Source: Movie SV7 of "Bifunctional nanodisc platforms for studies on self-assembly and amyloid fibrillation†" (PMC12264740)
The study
The authors test how lipid nanodiscs (small DMPC/DMPG 4:1 bilayer discs, about 10 nm across), held together by either a polymer belt (PMA) or a peptide belt (4F), affect the self-assembly of human amylin (hIAPP), a peptide hormone that can form amyloid. This is a cell-free experiment.

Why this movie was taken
It appears to belong to a set (SV3-SV8) in which nanodiscs deposited on mica are imaged by high-speed atomic force microscopy with freshly prepared hIAPP monomers. The text links this set to PMA-nanodiscs, but the belt type and hIAPP concentration (the study used 200 nM to 5 µM) are not certain for this file, nor is the time since peptide addition. There is no fluorescent marker; the orange scale is presumably surface height, brighter meaning taller. Single panel, 96 frames, printed clock 0.0 to 57.0 s (about 0.6 s per frame). Scale bar 50 nm; field about 200 nm wide.

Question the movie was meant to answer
What do the nanodiscs and the surface between them look like over time in the presence of hIAPP, and does anything change?

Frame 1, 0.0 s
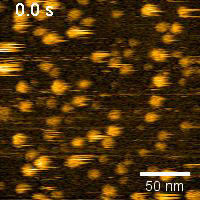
Nanodiscs, small patches of DMPC/DMPG bilayer held together at the rim by a polymer or peptide belt, sit on mica in the presence of human amylin (hIAPP). Pancreatic β-cells secrete this 37-residue hormone with insulin. From other work, its positively charged N-terminal half binds anionic lipids such as DMPG, often as a helix, and membranes can either speed its conversion to β-sheet amyloid or trap it in non-fibrillar forms, depending on lipid, belt and peptide-to-lipid ratio. The experiment asks whether peptide on or between the discs assembles, and whether the discs survive it.

At this moment the surface holds dozens of separate, rounded particles, mostly about 10-15 nm across, as expected for single nanodiscs slightly widened by the tip. A few touch as pairs or small clusters, and no elongated fibril is visible. The particles differ in height; the lower, smaller ones could be partly disrupted discs, free belt or hIAPP oligomers, which topography alone cannot separate. Monomers are probably too small and mobile to resolve here. Some particles trail streaks along the scan lines, suggesting loosely held discs or incomplete tip tracking, so streaks should not be read as fibrils.

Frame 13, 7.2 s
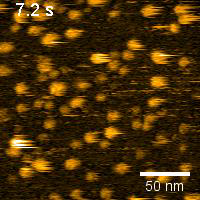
The discs keep their overall arrangement while the more weakly held material among them rearranges: most tall discs stay almost in place and remain compact over 7 s, so neither wholesale disc breakdown nor fibril growth is under way. Mica probably holds these discs through many weak contacts, leaving smaller or poorly attached particles free to hop, detach and rebind.

Near the lower left, a disc gains a touching neighbour by about 3 s, and the pair persists. Its upper member looks much taller in the latest scan, but with streaks this could be a loosely bound or stacked particle, or tip disturbance, rather than peptide build-up. To its right, one particle vanishes by 2.4 s and a lower one occupies nearly the same spot from about 4.8 s, fitting detachment and rebinding. Right of centre, a cluster builds around a disc that stays in place: a neighbour touches it from below by 1.2 s, another arrives at its left at 6.0-7.2 s, and a small one appears above it by 7.2 s. The central disc itself looks lower from about 6 s, so some lipid loss or exchange is possible, but the cluster forms by whole particles arriving. Nothing here shows whether hIAPP helps them stick; disc diffusion and tip pushing could suffice.

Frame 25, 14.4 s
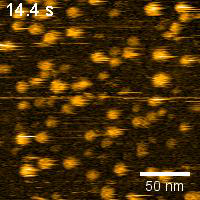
Loosely held discs keep exchanging places while the well-anchored majority stays put, and the lower-left pair shows that contact between discs need not be permanent. Its two members stay touching or nearly so until about 11 s. A very tall, streaked signal then crosses the upper one at 12.0 s, the lower one is smeared at 12.6 s and gone by 13.2 s, and the upper one falls back to ordinary disc height by 14.4 s. This weakens peptide build-up as an explanation for its earlier height and favours a transient stacked particle or tip disturbance.

To its right, a faint particle becomes taller in steps at nearly the same spot: low until about 8 s, higher from about 9 s, and at ordinary disc height by 13.8-14.4 s. This is the clearest gradual gain in the field so far. A jittering disc that finds firm contact would look like this, because the tip records a moving particle as low and blurred; exchange for a taller particle or build-up of peptide would look similar in topography. Right of centre, the low particles now line up as a row and shift between touching and separate, unlike a rigid protofibril. No fibril appears, and weak adhesion and tip pushing could explain all this without hIAPP.

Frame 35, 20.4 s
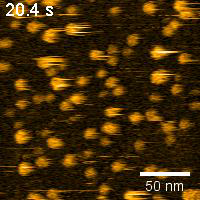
The mobile discs go on finding new sites and neighbours while the anchored ones hold, and mica near the centre gains a pair of discs. One particle settles there by 15.6 s with two particles to its right; by 17.4 s only one of these is seen, and it closes in to touch at about 18-18.6 s and stays to 20.4 s. This is probably lateral hopping followed by weak contact; hIAPP bridging is possible but unseen. Left of centre, a disc that had held its place since the start is gone by 19.2 s and leaves only smears.

At lower left, a new disc settles between about 16 and 17.4 s beside the particle that had grown taller, and that particle falls back to low height from about 18 s. Its gain was therefore reversible within seconds, which argues against steady peptide build-up. Below the tall disc at right, a streaked signal at 17.4 s becomes a compact particle by 18.0 s, as expected for a loose disc settling.

In the row right of centre, the blurred left member becomes compact by 15.6 s. The far-right member leaves by 18.6 s, a smear appears just below at 19.2 s, and a compact particle sits there at 19.8 s, so the same particle probably hopped. Still no fibril forms.

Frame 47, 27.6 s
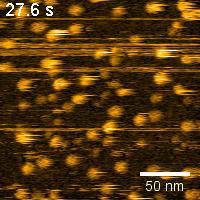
The weakly held discs keep turning over while the anchored ones hold, and one patch of mica left of centre shows a hop and a return. A compact particle appears at 21.0 s about 20 nm to the right of the site the departed disc had occupied. It stays until 23.4 s, blurs at 24.0 s and is gone by 25.2 s. A smaller, lower particle then sits close to the original site from 25.8 s. One loose disc sampling two neighbouring sites would fit, as would the arrival of different particles.

At lower right, two particles touch at 20.4 s. The upper one, which had arrived only about a second earlier, is gone in the next scan, while the low one beneath it stays. A loss within 0.6 s is too fast for gradual lipid loss and more like desorption or tip sweeping. The pair just above centre loosens by 26.4 s: its upper member becomes lower while the other looks taller, which argues against stable hIAPP bridging. Disc tilt, exchange or partial disruption could explain the height change.

Most tall discs persist and no fibril appears; the full-width lines at 27.6 s are scan disturbances.

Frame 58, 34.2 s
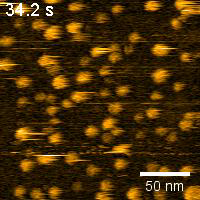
The surface population keeps reshuffling by arrival, departure and settling rather than growth. The full-width lines are gone by 28.8 s and the anchored discs are still in place, so that disturbance did not strip them off. The pair just above centre, however, has come apart: its upper member is gone by 28.2 s and the other stays as a single disc, so their contact lasted about 10 s.

Left of centre, on the patch that turned over earlier, two low particles stand in a short column from 28.2 s. The upper one is smeared at 30.0-30.6 s, then compact and taller from about 31.8 to 34.2 s, probably a loose disc finding firmer contact. Up and right of it, a low particle beside the former pair is still in place and still low at 34.2 s, as it has been in most scans since the first seconds. The low particle touching the tall disc to its left does not grow either, so neither behaves like an amyloid seed, though stable hIAPP oligomers or free belt remain possible.

Just below centre, a second low particle joins the one under a disc by about 31 s. To the right, the left member of a pair fades from about 32 s and ends smaller and lower, from exchange or partial disruption. The slanted particle below, seen only at 34.2 s, is probably a disc moving during the scan, not a fibril.

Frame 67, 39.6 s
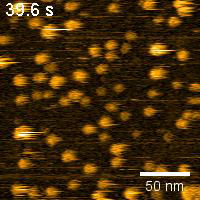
The disc population keeps shuffling without growing, and the slanted particle near the bottom shows this well: it is compact and disc-like by 34.8 s and stays so above its neighbour, supporting a disc settling rather than a fibril.

Left of centre, two small particles in a short column weaken and shift from about 37 s, and their site is nearly clear by 39.6 s. They probably hopped or desorbed stepwise. Just above, a low particle joins the touching pair by 39.0 s. This short chain formed by a whole particle arriving, not by elongation at an end, and hIAPP bridging is not needed to explain it. A disc-like particle also settles between two tall discs by 36.0 s and persists.

Above centre, in a group of three, the upper member rises from low to about disc height between 37.2 and 38.4 s while its lower neighbour hardly changes. A rise over two or three scans fits a disc tilting, settling or replacing a lower particle; peptide binding is possible, but topography cannot report it.

Just below centre, one of the two low particles beneath the disc is gone by 37.8 s, so that contact was weak. The anchored discs persist, shifting together only through slight stage drift.

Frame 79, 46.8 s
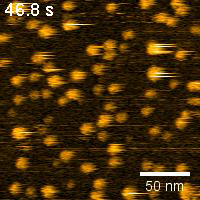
The weakly held particles keep sampling sites and neighbours, and the short chain left of centre soon comes apart. The low particle that had just joined the touching pair there is smeared at 40.2 s and gone by 40.8 s, while the pair itself is still together at 46.8 s. The third member thus stayed only about 2 s, which favours brief, weak contact over an elongating protofibril.

In the right half, a second chain assembles and loses a member in the same way. Particles settle on both sides of a low one by 40.8 s, making a slanted row of three. The left one smears at 42.0 s and is compact again afterward, probably a disc finding firmer attachment, and the right one is gone by 45.6 s. Near the top right, a disc-like particle is touching an anchored disc by 44.4 s and stays there, where only a faint, separate one had been.

Around the tall disc at lower left, low particles come and go without enlarging. Two others in a row above it persist at low height, so they could be stable oligomers, free belt or damaged discs, but they show no seed-like growth. The anchored discs remain and no fibril appears.

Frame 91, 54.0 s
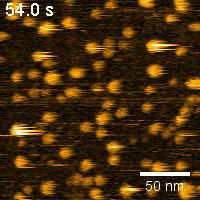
The mobile discs are still settling and parting on mica, and the closest things to filaments here are rows of separate particles. Near the bottom, a low particle joins a disc by about 49-50 s and another extends the row by 52.8 s, leaving three bumps side by side at 54.0 s. Stepwise arrival of whole particles explains this better than hIAPP elongation, though peptide could help them stick. Near the right edge, a slanted chain keeps its bumps distinct, but faint low material appears between its lower end and a nearby low particle. It comes and goes from 49.2 s, is clearest at 52.8-53.4 s and has almost vanished at 54.0 s. A small particle jumping in the gap would fit; so would belt or hIAPP, and the link is too unsteady for a rigid protofibril.

Above the disc beside the tall lower-left one, a faint particle gives way to streaks and then to a compact particle of ordinary disc height at 53.4 s. That abrupt change favours a disc settling over gradual oligomer growth. The upper member of the trio above centre drops back to low height between 49.8 and 50.4 s, and a pair near the top right loses one member by 49.8 s.

The two low particles in a row at left persist without enlarging. Most anchored discs survive, and no continuous fibril appears.

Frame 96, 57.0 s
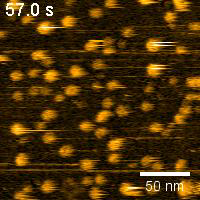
The discs end the movie as they began: a mostly anchored population with a loosely held minority exchanging around it, and the row near the bottom comes apart. Its left member smears at 55.2 s and has left the row by 55.8 s, leaving the other two, so that contact did not mature into a protofibril. Near the right edge, the particle below the slanted chain leaves between 55.2 and 55.8 s. The faint material between the chain and the low particle beside it is absent at 54.6 s, returns at 55.2 s and is present again at 57.0 s. Something keeps revisiting that gap, yet the chain's main bumps stay distinct, so this is not a stable, growing filament. Height cannot say whether it is peptide, free belt or a small moving disc.

The lower-left disc returns from its very tall, streaked signal to near ordinary height, again favouring loose attachment or tip disturbance over hIAPP build-up. The two low particles at left persist unenlarged.

No fibril formed, and about two-thirds of the tall particles present at the start still have a particle at their place. Because hIAPP nucleation can take up to an hour in solution [PMC3705543], 57 s without a peptide-free comparison cannot show that nanodiscs inhibit it.

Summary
Nanodiscs are small DMPC/DMPG bilayers held together by a belt. hIAPP, a cationic amyloid-forming hormone, can bind their anionic lipid, and the belt and peptide-to-lipid ratio may determine whether it then assembles or stays trapped. Here most tall discs keep their places from 0 to 57 s, moving together only by a drift of about 10 nm, while a loosely held minority hops, settles, touches and leaves. A lower-left pair parts at about 12.6 s, a pair that forms near the centre by 18.6 s comes apart by 28.2 s, a particle at lower right that had just touched a low one leaves between 20.4 and 21.0 s, and a slanted particle settles into a disc shape by 34.8 s. The chain left of centre loses its newest member by 40.8 s, a row of three in the right half loses one by 45.6 s, and the bottom row formed by 52.8 s loses one by 55.8 s. Whole particles arriving and leaving explain most changes. Weak adhesion, diffusion and tip pushing probably suffice, and an effect of hIAPP cannot be isolated.

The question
Partly answered. The discs remain mostly separate, compact particles, and the mica between them carries changing low particles but no continuous fibril at any time. Fibrils would have been recognisable: in two other movies of the study, whose conditions I cannot confirm, they are hundreds of nanometres long and gain material over 12.5 minutes. Something does change here: individual particles exchange sites, contacts and apparent height, but I see no sustained growth or widespread loss of discs; the number of resolved particles falls only slightly, from about 80 to about 75. Faint material between the slanted chain near the right edge and a low particle recurs from about 49 to 57 s and remains unidentified. Topography cannot tell low discs, free belt and hIAPP oligomers apart, or show whether monomers coat the discs. In other nanodiscs, held by a protein belt, hIAPP aggregation was delayed under most conditions, less so as DMPG rose [PMC5706959]. Without a peptide-free movie, known timing after peptide addition or longer observation, this movie does not show that nanodiscs inhibit amyloid.

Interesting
1. Anchored and mobile particles coexist throughout. About 70% of the tall particles seen at 0 s have a particle at the same place at 57 s, against about 40% of the low ones and 15% expected by chance. The difference may lie in lipid charge, belt coverage, bound peptide, size or the mica beneath. I am confident of the difference in persistence, not its cause. Track dwell times without hIAPP, at varied salt and tip force, and with each belt.

2. Two low particles in a row at left stay unenlarged from the first seconds to 57.0 s, close or touching. They could be damaged discs, free belt or non-growing hIAPP oligomers. I am fairly sure they persist and unsure what they are. Compare peptide-free discs and hIAPP alone, or use labelled peptide or antibody recognition imaging.

3. Apparent height can switch both ways at a fixed site. The upper member of a trio above centre rises to disc height at 37.2-38.4 s and drops back between 49.8 and 50.4 s while its lower neighbour hardly changes, and a particle at lower left rises from about 9 to 14 s and falls again from about 18 s. Disc tilt, exchange, loose attachment or reversible peptide binding are possible. I am confident of the trio's change and unsure of the cause, since tracking errors affect height. Measure heights at several forces, with and without hIAPP.

